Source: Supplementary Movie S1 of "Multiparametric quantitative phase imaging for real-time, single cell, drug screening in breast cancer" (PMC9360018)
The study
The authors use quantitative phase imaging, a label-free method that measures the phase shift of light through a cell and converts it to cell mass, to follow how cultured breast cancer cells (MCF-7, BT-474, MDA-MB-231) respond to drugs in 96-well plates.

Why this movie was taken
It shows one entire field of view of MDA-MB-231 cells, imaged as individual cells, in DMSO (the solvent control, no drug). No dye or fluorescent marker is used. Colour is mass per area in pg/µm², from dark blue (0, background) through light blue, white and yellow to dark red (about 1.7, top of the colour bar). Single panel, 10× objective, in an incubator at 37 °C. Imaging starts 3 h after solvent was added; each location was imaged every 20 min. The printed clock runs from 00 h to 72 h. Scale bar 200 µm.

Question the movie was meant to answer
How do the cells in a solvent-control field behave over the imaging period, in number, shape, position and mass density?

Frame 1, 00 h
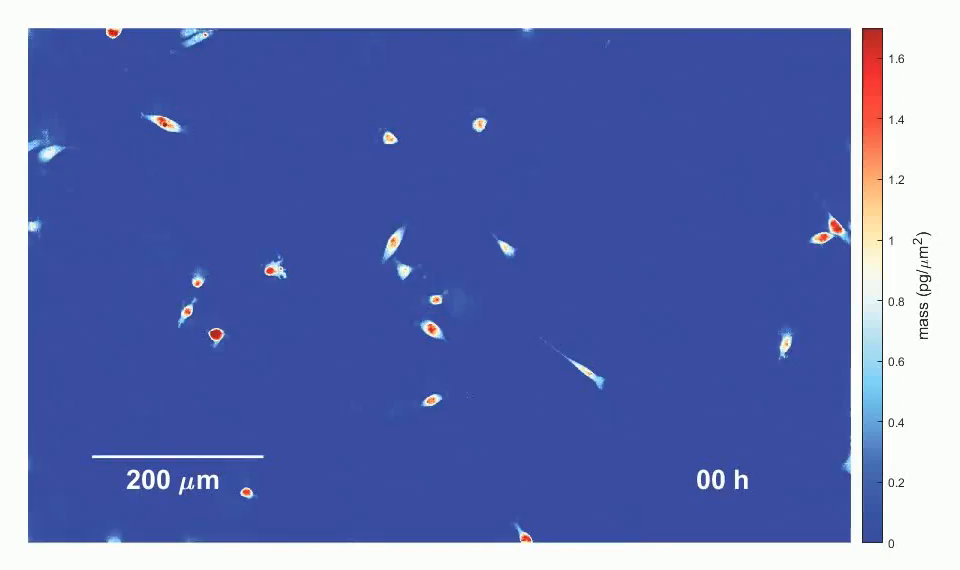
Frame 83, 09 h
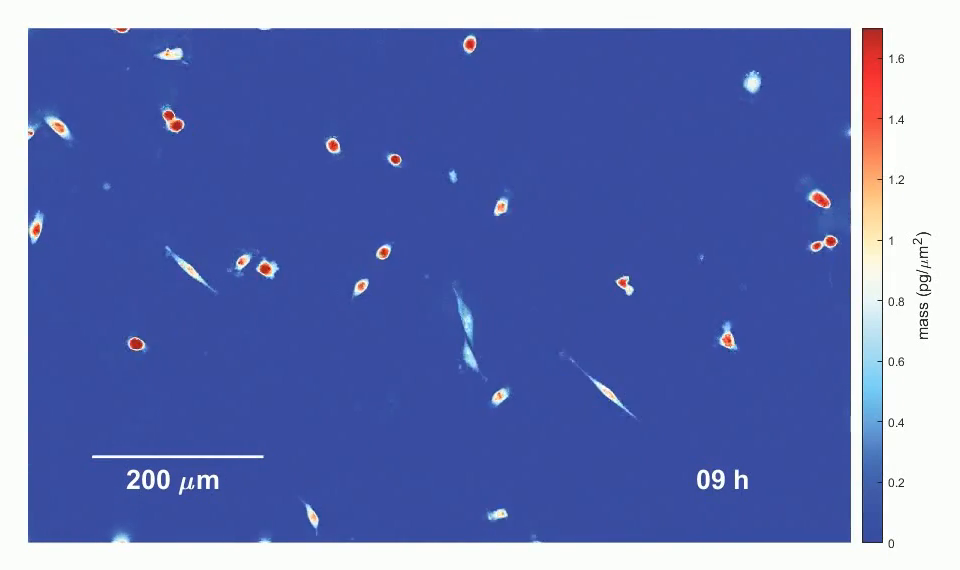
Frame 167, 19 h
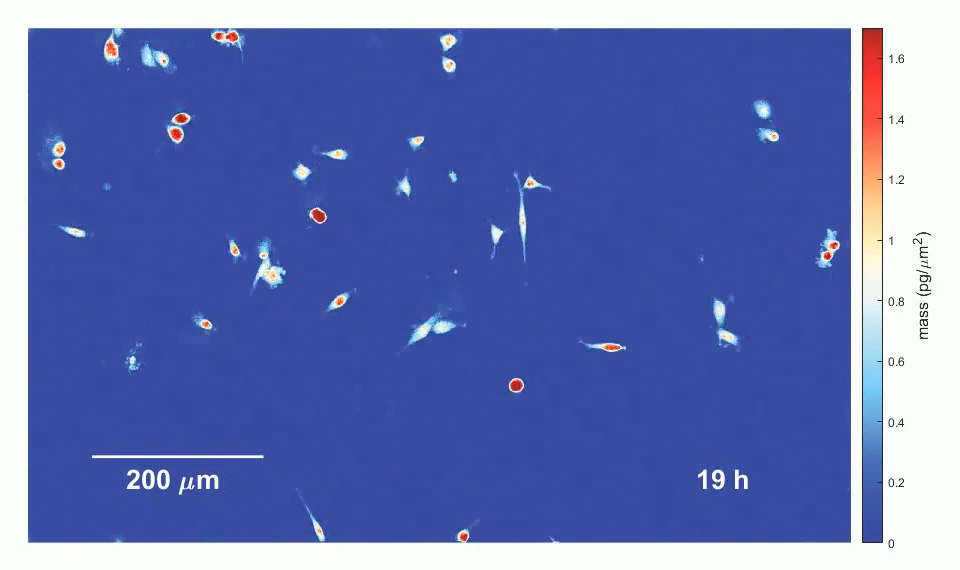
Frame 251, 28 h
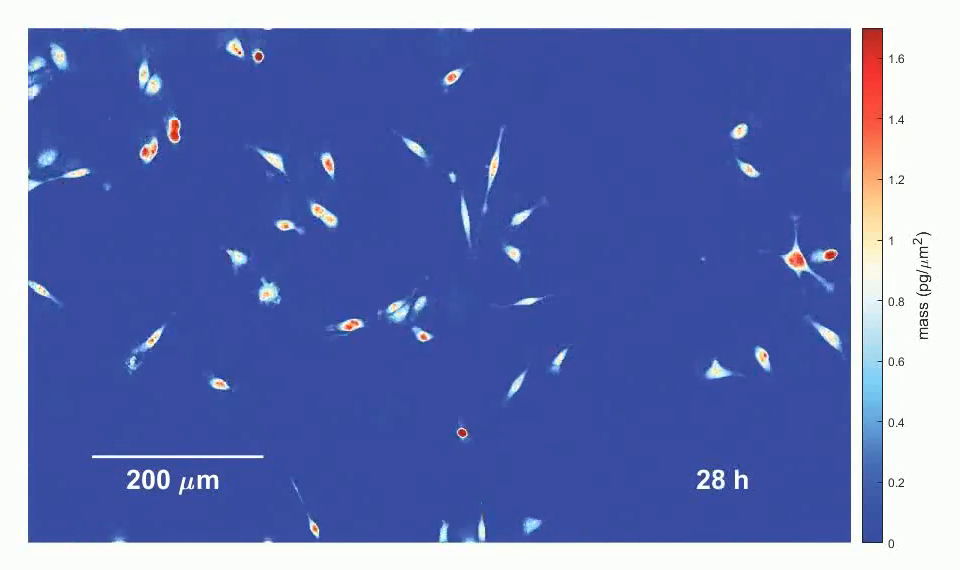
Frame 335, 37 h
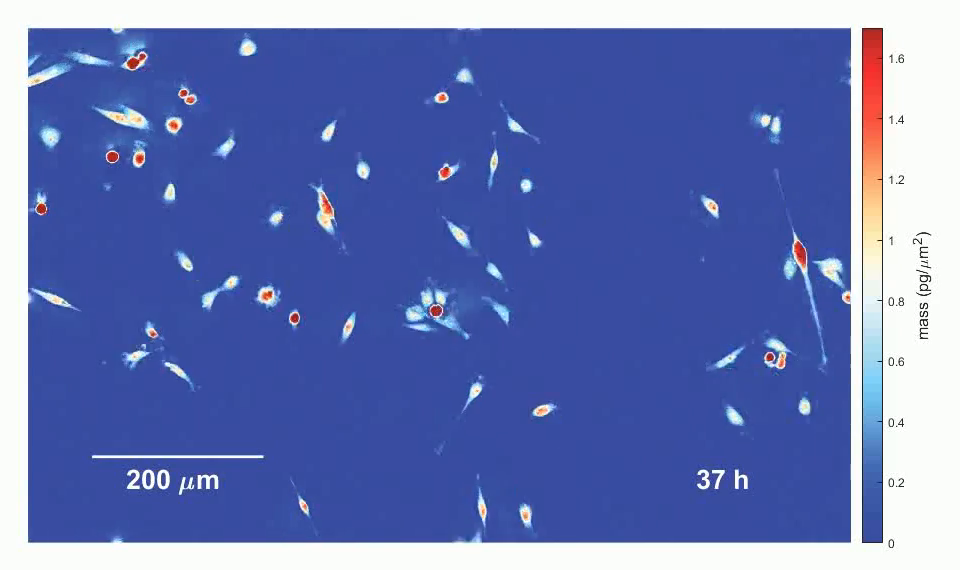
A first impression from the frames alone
Sisters contract together in mid-cycle, at a similar age, without dividing. Seen: both first sisters become small, compact bodies around 12–14 h, about 9–11 h after birth, then respread as pale cells and divide only near 25 h. The two sisters from the 20 h division, already apart, each become a small dense body around 28–31 h, about 8–11 h after birth, then respread undivided. Established: adhesion area in cultured cells changes with cell-cycle stage, and siblings share cycle timing. Inference: the contraction may be a cell-intrinsic adhesion or contractility programme tied to age after birth, not random poor attachment. Two families are too few to exclude coincidence or a shared local disturbance.

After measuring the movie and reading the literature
Sister cells shrank together in two families
In 2 of 14 followed pairs of sister breast cancer cells, both sisters shrank and re-spread together about 8–12 hours after birth; the other 12 pairs did not do so, so this looks like ordinary shape fluctuation that coincided in two families rather than a timed programme.

Two limits first. No test for cell-cycle phase or adhesion can be run on this label-free movie, and the one held-out test of sister similarity came out negative.

The event itself is real, in 2 of 14 followed sister pairs. In the family born at 2 h, both sisters lose about a third of their area and half their length, are smallest 11–12 h after birth, re-spread, and divide about 22 h after birth. In the family born at 19 h, two separated sisters become dense bodies 14–20 µm long about 8.3–11.7 h after birth, then stretch out undivided. Mass is nearly unchanged, so shape changes. Neighbours of the second family stay spread.

The proposed meaning does not hold up. Mass was recovered from the colour bar, cells tracked, and daughters checked in montages. Aligned to birth, median area of 23 daughters shows no clear dip at 8–12 h. Of the 12 other pairs, none has both sisters dipping, three have one, and nine have neither. Random pairing of the daughters that dip would give two joint pairs about one time in seven (my arithmetic).

Some measurements lean the other way. Ten of 19 length troughs fall at 8–12.5 h, although 9 of 23 daughters have no length trough. In the eight early pairs, sisters resemble each other more than shuffled pairs: area r is 0.40 against 0.06 at age 6–16 h (p = 0.003), and uncorrected p is below 0.05 in 4 of 8 windows for area and 6 of 8 for length, but 1 of 8 for density. Unrelated cells beyond 40 µm show almost nothing. Six later pairs, not used to choose the window, average zero for area and length. Crowding could hide an effect there, so shared sister dynamics are weakened, not excluded.

The best reading is ordinary reversible retraction that coincided in two early families. One untreated cell in Movie S4 also compacts, re-spreads and later divides alone; none of three opened movies can test sisters.

I did not find it in the source paper: text, Figs 1 and 4, supplement text and reviews deal with mass growth and drug response. Figs 2, 3, 5 and supplementary figure images were not opened. Nearest opened work describes rounding after adhesion loss, reversible MDA-MB-231 shapes and adhesion changes through interphase. What is left as new is a description of two pairs. Isolated sister pairs with cell-cycle and adhesion reporters would settle it.

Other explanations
1. Age-timed cell-intrinsic programme (about 7%). For: four sisters contract at 8–12.5 h; 10 of 19 length troughs fall there. Against: 9 of 12 other pairs have no dip beyond −0.2 in either sister, 3 have it in one, 0 in both; only 3 of 24 other daughters dip so far; no clear dip in the aligned median. Published adhesion area rises G1 to S and falls in G2 shortly before mitosis; phase is unknown here. Needed tests, cell-cycle and adhesion reporters, cannot be run on this movie.

2. Inherited shape-dynamics state without a fixed age (about 12%). For: early-pair correlation, highest at zero and one hour lag (0.40, 0.39); unrelated cells 40–80 µm apart give −0.03 ± 0.05 (n = 75 windows). Against: held-out pairs give 0.00; without the two nominated families area r is 0.31 and length r 0.18 at 6–16 h, and area r 0.04–0.14 in windows starting by 5 h. Same-clock unrelated area r at 6–16 h was 0.14 (n = 59), so part may be shared time.

3. Contact or local disturbance (about 8%). For: family 1 sisters average 27 µm apart and touch; unrelated windows under 40 µm give r = 0.28 ± 0.21 (n = 7). Against: family 2 sisters average 68 µm apart and their nearest neighbours stay spread.

4. Field-wide event or artefact (about 3%). Compact fraction was 0.04, 0.08 and 0.14 at 26–28, 28–30 and 30–32 h, against 0.04–0.30 overall, so no peak for family 2. It was 0.13 at 12–14 h but 0.25 at 14–16 h, so a weak link for family 1 is not fully excluded. Saturation at 1.7 pg/µm² lowers mass but does not shrink area.

5. Failed mitosis: both families recover undivided, and family 1 divides later.

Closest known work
Nearest opened: PMC10165398 (passages): interphase cells round by actomyosin contraction after partial loss of adhesion. Same: non-mitotic rounding. Differs: enzyme-induced, no lineage.
PMC8833404 (passages): MDA-MB-231 morphotypes, mostly stable, some transient and reversible. Same: same parental line. Differs: no age alignment or sister correlation.
PMC6122981 (passages): adhesion-complex area rises G1 to S and falls in G2 in HeLa and U2OS. Differs: no sisters; the fall is shortly before mitosis.
Abstracts only, not opened: PMC6299096, PMC7018508, PMC9822260: lineage correlation of cycle timing or fate. PMC9413677: similarity of paired sisters in single-cell tracking.
Left as new: at most the description of two sister pairs contracting together in mid-cycle. Searches found no direct match, in titles and abstracts only.

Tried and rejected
Birth-aligned dip: not clear in 23 daughters. Trough detector: finds all four nominated cells, so it can see the event; area troughs scatter, length troughs lean to 8–12.5 h (10 of 19). Sister correlation in eight windows and three measures: mixed, uncorrected. Distance-matched unrelated cells: near zero beyond 40 µm. Held-out pairs: no effect. Field-wide synchrony: none at family 2; 0.25 compact at 14–16 h, just after family 1. Repair of lost early tracks: abandoned because of overlaps, exits and a fused pair. Limits: possible identity swaps in contacts and crowds, threshold 0.3 pg/µm² misses thin skirts, compressed video, one field.

